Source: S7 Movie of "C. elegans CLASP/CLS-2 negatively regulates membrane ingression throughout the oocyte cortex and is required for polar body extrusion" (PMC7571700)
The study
The authors film live C. elegans oocytes during meiosis I in controls and in three spindle assembly-defective backgrounds, lacking CLASP/CLS-2, kinesin-12/KLP-18 or katanin/MEI-1, to ask how the spindle relates to the membrane movements of polar body extrusion.

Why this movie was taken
It is one of two examples of an oocyte depleted of KLP-18 by feeding RNAi (shifted to 26°C for 16 h before imaging). Earlier work showed that such oocytes build monopolar spindles. The oocyte was cut out of the worm (ex utero) and imaged by spinning disk confocal. mCherry::PH marks the plasma membrane (black, inverted contrast); GFP::H2B marks chromosomes (magenta). Single panel. Each frame projects the five focal planes, 1 µm apart, that cover most of the chromosomes (sum projection for membrane, maximum for histone). Images were taken every 10 s; 30 frames, so about 5 min if none were dropped. No clock or scale bar is visible.

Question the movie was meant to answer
Without KLP-18, what does the plasma membrane do near the chromosomes and around the rest of the oocyte during meiosis I, and what happens to the chromosomes?

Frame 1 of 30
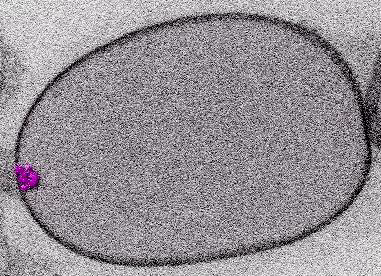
The oocyte is in meiosis I, about to attempt a very unequal division, and its chromosomes already sit at the cortex. Normally, six bivalents align on a small acentrosomal spindle, which shortens and rotates end-on to the cortex. At anaphase, RhoA-driven actomyosin contractility makes shallow furrows form and regress around the oocyte, while a contractile ring assembles over the spindle. Membrane bulges out through this ring, which ingresses past one chromosome set and pinches it off as the first polar body. Kinesin-12/KLP-18 helps sort microtubules into two poles; without it, earlier work found monopolar spindles. The experiment therefore asks whether the cortex still contracts and builds a productive ring when there are no two opposed poles to separate the chromosomes.

For now the cortex is quiet: mCherry::PH traces a smooth, convex membrane with no furrows or outpocketing. GFP::H2B shows one compact, lobed cluster against the membrane at one end of the oocyte, with individual bivalents not clearly resolved. This probably precedes the anaphase contractions, though a single frame cannot stage it. Spindle microtubules are unlabelled, so monopolarity is inferred, and the projected histone signal partly hides the adjacent membrane.

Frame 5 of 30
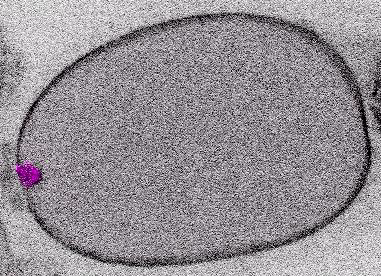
The oocyte has not visibly begun anaphase contractions: over about 40 s, mCherry::PH still traces a smooth membrane with no furrows, so any actomyosin tension is either low or too evenly spread to fold the cortex. The one candidate for an early change lies beside the chromosomes, where the membrane on one flank looks fainter and slightly flattened or drawn inward. That could be the first local cortical deformation, but it is small, and a tilted or out-of-focus membrane in the projection could look the same.

The chromosomes stay together at the cortex. Their GFP::H2B signal looks a little more compact and less lobed, with no sign of two sets separating. Bivalents drawing closer around a single pole would fit the monopolar spindle expected without KLP-18, but a slight rotation or overlap in the maximum projection could also explain it. The cluster's continued position against the membrane suggests that cortical association persists in this oocyte despite KLP-18 depletion.

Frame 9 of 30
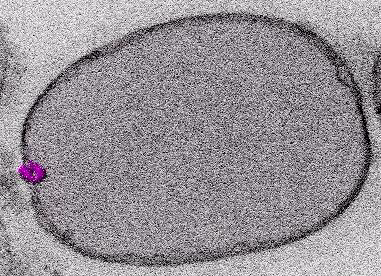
The oocyte has probably entered anaphase I, because its cortex is now contracting. Within about 20 s of the last note, mCherry::PH shows a small infolding on the long side nearer the chromosomes, which flattens into a broad, shallow dent. By now a double-edged fold has also appeared at the end far from the chromosomes. Such scattered, shallow furrows fit cortex-wide RhoA-driven actomyosin contractility, so this activity apparently does not need KLP-18 or, if the spindle is monopolar as expected, two opposed poles.

The chromosome-bearing end has drawn inward slightly, most on the flank suspected earlier, which strengthens the case for real local deformation. The cluster's outer edge now lies a little beyond that flank's membrane, perhaps an early outpocketing, though histone signal hides the membrane there.

GFP::H2B has opened into a small ring with a weak centre. Chromosomes arranged around a single pole would look like this, but the pole is unlabelled. No two sets are separating.

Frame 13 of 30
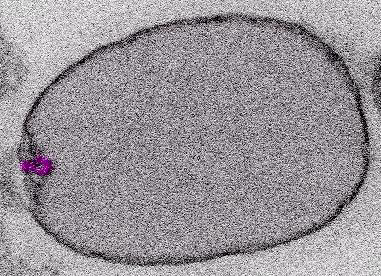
The oocyte is now concentrating its contraction around the chromosomes, probably as a contractile ring assembles there. Over about 40 s, mCherry::PH shows the membrane on both flanks of the cluster drawing inward, leaving the chromosomes in a shallow notch. By now one flank has a doubled contour, which fits a fold with inner and outer walls, although summing focal planes through a curved rim could add to it. Elsewhere furrowing is transient: the fold at the far end has flattened, and small infoldings on the long side came and went. Such regression is typical of global anaphase furrows.

The GFP::H2B ring has lengthened by about a fifth perpendicular to the cortex into a small outer lobe joined to a larger, ring-like inner one, with a waist near the membrane. This weakens the earlier view of a single unsplit ring, but the lobes remain connected. The lengthening is inward: the outer end hardly moves while the inner end goes deeper. The lobes could therefore be chromosomes beginning to part, or one monopolar cluster pinched at its waist by the ring; nothing yet shows chromatin being pushed outward through it.

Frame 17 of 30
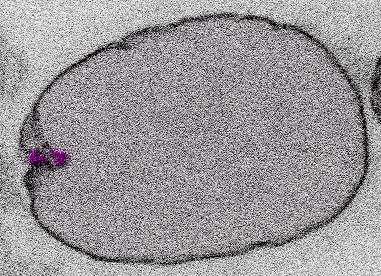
The oocyte is now parting its chromosomes into two masses while the membrane around them ingresses. GFP::H2B stays joined by a broad neck for about 20 s, then thins to a bridge and breaks over the next 20 s, leaving a clear gap between a mass near the cortex and a deeper one. That argues against the single pinched cluster I considered before. How a monopolar spindle would do this is unclear: in other KLP-18-depleted oocytes the anaphase chromosomes move in to the single pole, and in most cases all stay in the oocyte (PMC4481507). The ring may divide a cluster, or KLP-18 depletion may be incomplete, leaving some bipolarity to drive anaphase.

mCherry::PH extends inward along one flank of the chromosomes as far as the gap, and the opposite flank encloses a small membrane-bounded pocket. This fits contractile ring ingression, with the outer mass perhaps inside a forming polar body. Both masses moved inward, so they were probably carried in with the membrane rather than pushed out by cytoplasmic pressure. No closure is visible between them.

Shallow folds persist on one long side and a small one has appeared opposite, so global contractility continues.

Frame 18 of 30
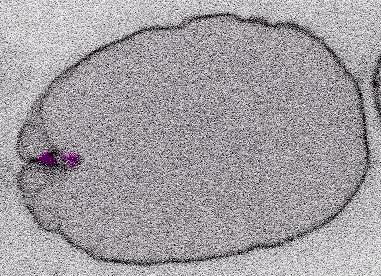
The oocyte is drawing its chromosomes deeper into the cytoplasm as the membrane around them invaginates. In about 10 s both GFP::H2B masses move inward by roughly three-quarters of a mass width, yet their spacing grows by only about a twentieth. Further anaphase separation therefore did not drive this step; the masses were probably carried by the ingressing membrane.

The mCherry::PH flanks now bulge outward and nearly meet at the surface, joined to the outer mass by a narrow membrane stalk. The outer mass has darkened where membrane overlaps it, and membrane flanks the gap, so the ring is probably constricting there, but no membrane clearly crosses it. The pocket I described on one flank has swollen into a broader shoulder, so it looks less like a forming polar body and more like oocyte cortex displaced around the invagination, though a faint inner contour remains. Histone signal also drops by about a third in this step, so a small change of imaged planes may add to the altered outlines.

Global contractility continues: a new small fold appears on a long side near the chromosomes, and the opposite side undulates more broadly.

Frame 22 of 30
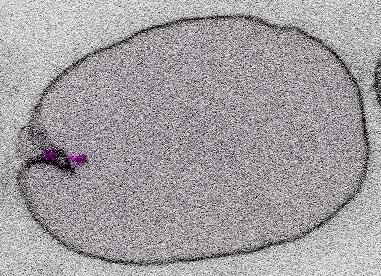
The oocyte now seems to be closing its contractile ring between the two chromosome masses, probably enclosing the outer one in a polar body. Over about 40 s, mCherry::PH gathers into a dense, one-sided fold running from the surface, under the outer mass, to the flank of the inner one, and membrane signal strengthens in the gap. On the opposite flank, a faint-walled compartment lies outside the main oocyte contour, with the outer mass at its inner end. This revives the forming polar body I had downplayed; the other shoulder still looks like oocyte cortex. Summed planes cannot prove that the neck has sealed.

Unlike in the previous step, the masses separate more than they travel together: the outer one barely moves while the inner one shifts about twice as far, widening their spacing by roughly an eighth. Ingressing membrane could push them apart, or residual spindle bipolarity could contribute.

Elsewhere the cortex smooths, leaving mainly one shallow dent, so global contractility is probably waning.

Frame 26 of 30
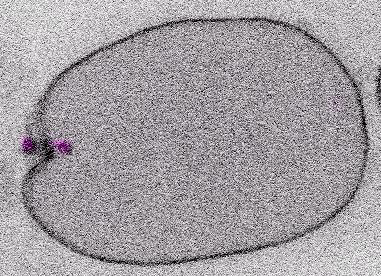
The oocyte is now letting its deep invagination unfold, which carries the outer chromosome mass to the surface, probably inside a polar body. Over the first 20 s both GFP::H2B masses move outward, the outer one leading. The inner mass then nearly stops its outward movement while the outer one edges on, so the spacing widens by about a quarter in all, more than half of it in those first 20 s. Both masses also shift sideways along the cortex. The shared movement reverses the earlier inward carriage and fits relaxation of cortical tension, perhaps helped by cytoplasmic pressure; the extra separation could come from the ring or from a residual spindle.

mCherry::PH opens from a narrow, deep fold into a broad V-shaped notch. Dense membrane remains between the masses, with the inner one just beneath it, as expected of a closing neck, though sealing is still unproven. The compartment around the outer mass flattens against the oocyte, and its outer wall is too faint to trace completely.

The last dent elsewhere disappears, supporting the view that global contractility is ending. If this partition holds, KLP-18-depleted oocytes can at least sometimes expel part of their chromatin; regression remains possible.

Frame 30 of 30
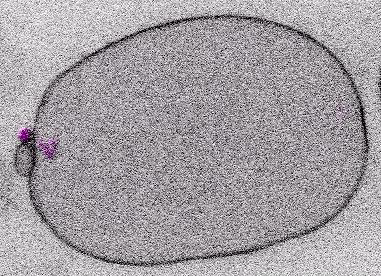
The oocyte has probably completed an extrusion: its cortex springs back, leaving a small membrane-bound body outside and one chromosome mass beside it. Within about 10 s mCherry::PH loses most of the V-shaped notch, and a faint compartment shows where the notch was; 10 s later it is a rounded outline against a nearly continuous oocyte membrane, and both persist to the end. The outer GFP::H2B mass sits against one end of this polar body rather than clearly inside its outline, so its enclosure is unproven. The compartment now lies on the opposite side of the mass from where I placed it. The mass slid along the cortex meanwhile, so the body may have rolled, or the fold may have hidden it.

The masses draw about a fifth closer, mostly over the first 20 s, as the inner one rises with the cortex. Relaxation of the invagination explains this better than continued spindle elongation. The inner mass spreads and its peak signal dims while its total stays about the same, probably because chromosomes loosen or rotate rather than being lost.

This KLP-18-depleted oocyte thus contracts, invaginates deeply and apparently expels some chromatin. Whether partitioning was accurate, and whether the body later regresses, remains unknown.

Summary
The oocyte divides very unequally: actomyosin contractility furrows its cortex globally, while a contractile ring over the chromosomes pinches off a polar body. At 0 s, mCherry::PH is smooth and GFP::H2B shows one cortical cluster. By 80 s the cortex makes shallow, transient furrows and the chromosomes form a small ring, as expected around a single, unlabelled pole. From about 120 s the membrane flanking the chromosomes ingresses while the cluster elongates inward, and between 150 and 160 s its neck breaks, leaving two chromatin masses. At 170 s both masses are carried inward together, so the membrane is probably moving them. By 210 s a deep, one-sided fold reaches to about 15% of the oocyte's length, beside the gap between them, while global furrowing wanes. From about 210 to 250 s the invagination opens into a notch, then recoils. By 290 s the cortex is smooth, with a small membrane-bound compartment outside, one chromatin mass at its edge and the other inside the oocyte.

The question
In this KLP-18-depleted oocyte, the membrane beside the chromosomes ingresses, invaginates deeply and apparently pinches off a small body. Elsewhere the cortex makes shallow furrows that regress. The chromosomes part into two masses, one apparently expelled and one retained. Frames 9, 17, 22 and 30 show this sequence. The movie answers the question partly. Furrowing, invagination and chromatin separation are clear, but neck sealing, enclosure of the outer mass and later stability are not. In the study's two control movies, two chromosome sets are already apart under a smooth membrane before furrowing starts; here furrowing starts around a single cluster. The study's other KLP-18-depleted oocyte also ends with a chromatin mass at a small external body and fainter chromatin inside. Earlier work found that monopolar anaphase draws chromosomes to one pole and usually leaves them all in the oocyte (PMC4481507), so the split seen here is not the common outcome described there. Spindle poles are unlabelled and depletion is unmeasured, so I cannot say that a monopolar spindle produced the separation, and two oocytes give no frequency.

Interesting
1. Both chromatin masses move inward at nearly constant spacing (frames 17-18), then outward as the notch opens, the outer one leading. Chromatin may be tethered to the ingressing cortex, or pushed by it. I am fairly confident of the shared movement, less of its cause. Labelled tubulin and myosin, plus laser cutting between chromosomes and cortex, would test this.

2. The deepest fold is one-sided (frame 22), and the final compartment lies beside its chromatin rather than around it (frame 30). The ring may close asymmetrically, leaving chromatin poorly enclosed. Confidence is moderate to low, because projection can mislead. Full z-stacks with labelled myosin or anillin would resolve this.

3. A faint GFP::H2B patch appears near the opposite end at about 220-240 s and stays there to frame 30. It could be sperm chromatin acquiring maternal histone or entering the imaged planes. I am fairly confident that the patch is real, because it persists at one place, but not of its identity. Deeper stacks and mating with males carrying labelled sperm DNA or mitochondria would test this.

